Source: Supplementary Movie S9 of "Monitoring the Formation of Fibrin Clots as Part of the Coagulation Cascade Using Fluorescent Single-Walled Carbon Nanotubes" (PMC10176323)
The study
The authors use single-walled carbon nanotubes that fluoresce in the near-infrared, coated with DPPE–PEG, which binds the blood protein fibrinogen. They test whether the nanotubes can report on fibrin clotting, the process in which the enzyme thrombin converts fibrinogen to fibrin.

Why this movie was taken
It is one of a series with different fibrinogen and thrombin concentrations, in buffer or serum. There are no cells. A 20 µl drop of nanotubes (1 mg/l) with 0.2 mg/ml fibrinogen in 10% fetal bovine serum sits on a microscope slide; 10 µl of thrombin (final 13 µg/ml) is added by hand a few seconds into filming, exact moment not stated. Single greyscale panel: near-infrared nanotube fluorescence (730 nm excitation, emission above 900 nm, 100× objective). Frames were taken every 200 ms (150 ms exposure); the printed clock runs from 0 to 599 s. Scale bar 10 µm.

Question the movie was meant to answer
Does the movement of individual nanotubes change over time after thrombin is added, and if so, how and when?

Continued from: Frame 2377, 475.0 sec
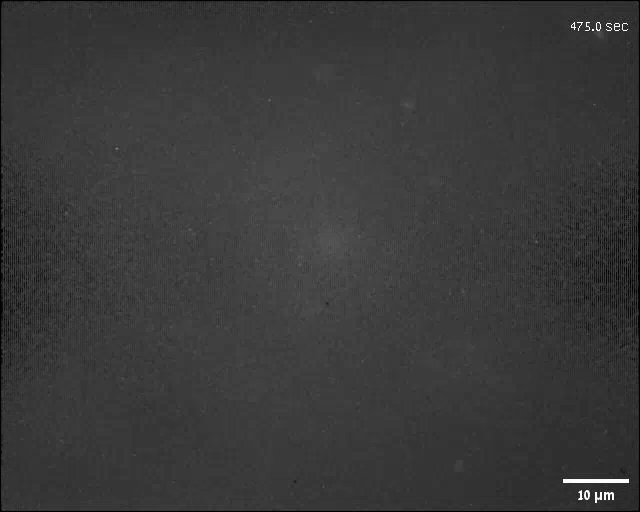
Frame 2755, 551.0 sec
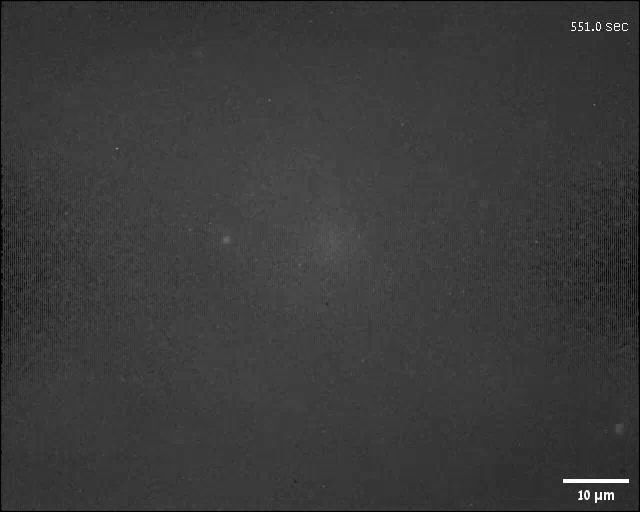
A nanotube is again lingering at one place about nine minutes after thrombin's probable arrival, only about 3 µm from where one was held earlier. From about 504 s a compact spot there reappears again and again within about a micrometre, fading for a few seconds between sightings as if moving in and out of focus. It is most continuous at 528–532 s. It may be the same tube or another caught at the same spot. Two long stays so close together, with none elsewhere in the field, suggest a local holding structure, perhaps a fibrin strand or patch; a sticky point on the glass is the main alternative.

Elsewhere tubes still come and go freely. The several at 513 s are mostly gone by 526 s, and the bright tube beside the glow at 551 s is a newcomer. Their one-second steps remain near 2 µm²/s, so the liquid around the held tube has not gelled.

The lasting, field-wide change is therefore fewer tubes, not slower ones. Fibrin could have retained the missing tubes elsewhere, or they may never have been mixed back into this liquid. A buffer-only addition would help separate these, as stirring would occur without clotting.

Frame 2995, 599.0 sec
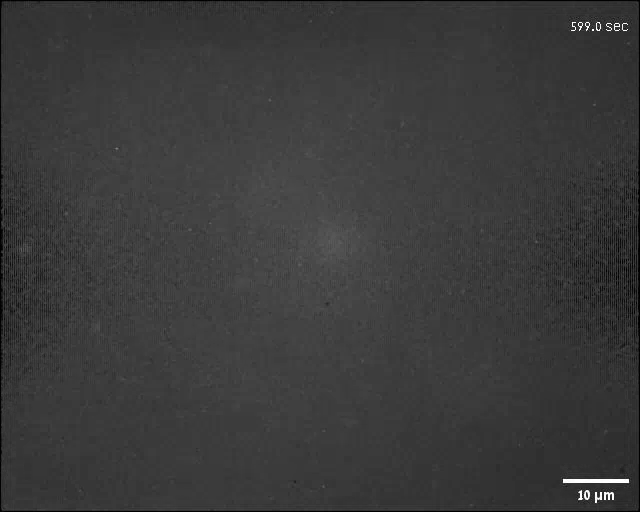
The liquid in view ends the movie mostly mobile, nearly ten minutes after thrombin's probable arrival, with one nanotube still returning to the same place. The lingering spot near the field edge is seen repeatedly to about 581 s, still within about a micrometre, and then only doubtfully. All the others pass through: the tube beside the glow at 551 s is gone by 559 s, those at 567 and 575 s do not stay, and only faint patches remain at 599 s.

Over the whole movie, tube number fell abruptly around 23–24 s to roughly a tenth and recovered only slightly. The mobile tubes moved at least as far per second after the addition as before it, and at most two were held, in one small region from about 294 and 504 s. Gelation of the whole field is therefore not supported. A local failure to clot, fibrin too open or weakly bound to hold most tubes, or fibrin retaining most tubes elsewhere would all fit, with the held tube perhaps marking a sparse strand. Scarcity alone does not show clotting, and without an image of fibrin the holding could also be contact with the glass.

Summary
Nanotubes coated with DPPE–PEG bind fibrinogen, so they should slow or stop if thrombin converts it to fibrin that links into a mesh. Fibrin itself is invisible here. From 0 to 22 s the drop behaved as a liquid: tubes entered and left the focal plane within seconds and moved typically 2–3 µm each second, about 2 µm²/s. Brief hints of slowing at 11 and 20 s did not last.

At 23 s the sharp tubes gave way to faint smears, and by 24 s the smears and most of the diffuse glow had gone. This was probably the manual thrombin addition displacing tube-rich liquid, perhaps with a shift of focus. Other movies of the series darken just as abruptly at about this time. It was too fast and uniform to be clotting.

From about 26 s roughly a tenth of the original number of tubes was in view, and these moved freely to the end. The number rose only slightly over nine minutes. One exception stands out: near the field edge a tube was confined within a micrometre or so of a slowly shifting place from about 294 to 362 s. A tube, perhaps the same one, kept returning to a spot about 3 µm away from about 504 to 581 s.

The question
For most tubes, movement did not slow after thrombin. One-second steps correspond to about 2 µm²/s before the addition, roughly 3–5 µm²/s in the first two minutes after it, and about 2–3 µm²/s from 150 s on. The early rise probably includes stirring, and the later easing never falls below the starting value. Fewer than one spot in six stays put for a second, and almost none for ten, apart from the held tube.

The movie can show arrest when it happens. In another movie of the series, equally poor in tubes, about half stay in place by 1–2 minutes and about 70% for ten seconds or more between 200 and 400 s. A review of such droplet experiments gives diffusion falling from 8.9 to 2.4 × 10⁻⁴ µm²/s on clotting [PMC11492180]. Nothing like that spreads through this field. The only confinement is local, late and limited to one or two tubes. Fibrin elsewhere in the drop cannot be judged.

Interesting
First, the held tube. For over a minute its mean squared displacement stayed below about 2.5 µm², where free diffusion would give hundreds. It jiggled and bobbed through focus, which fits a flexible tether or a small pocket, perhaps a fibrin strand. Two stays 3 µm apart suggest a local structure. I am confident it was confined, but not of the cause: contact with the glass is the main rival. Labelled fibrinogen and focus positions above the glass would test this.

Second, most tubes still moved minutes after well-mixed thrombin would be expected to clot fibrinogen. Fibrinogen may be locally scarce, the network too sparse, or the tubes weakly bound; serum is known to blunt the tubes' response to fibrinogen [PMC4729864]. Turbidity, fibrin imaging, premixing and serum-free controls would separate these.

Third, tube-rich liquid did not visibly return, although in another movie of the series both tube number and glow recovered within about six minutes. Fibrin may have retained tubes elsewhere, mixing may have stayed poor, or the plane may have been left near the drop's edge. Scanning the whole drop alongside a buffer-only addition would help.

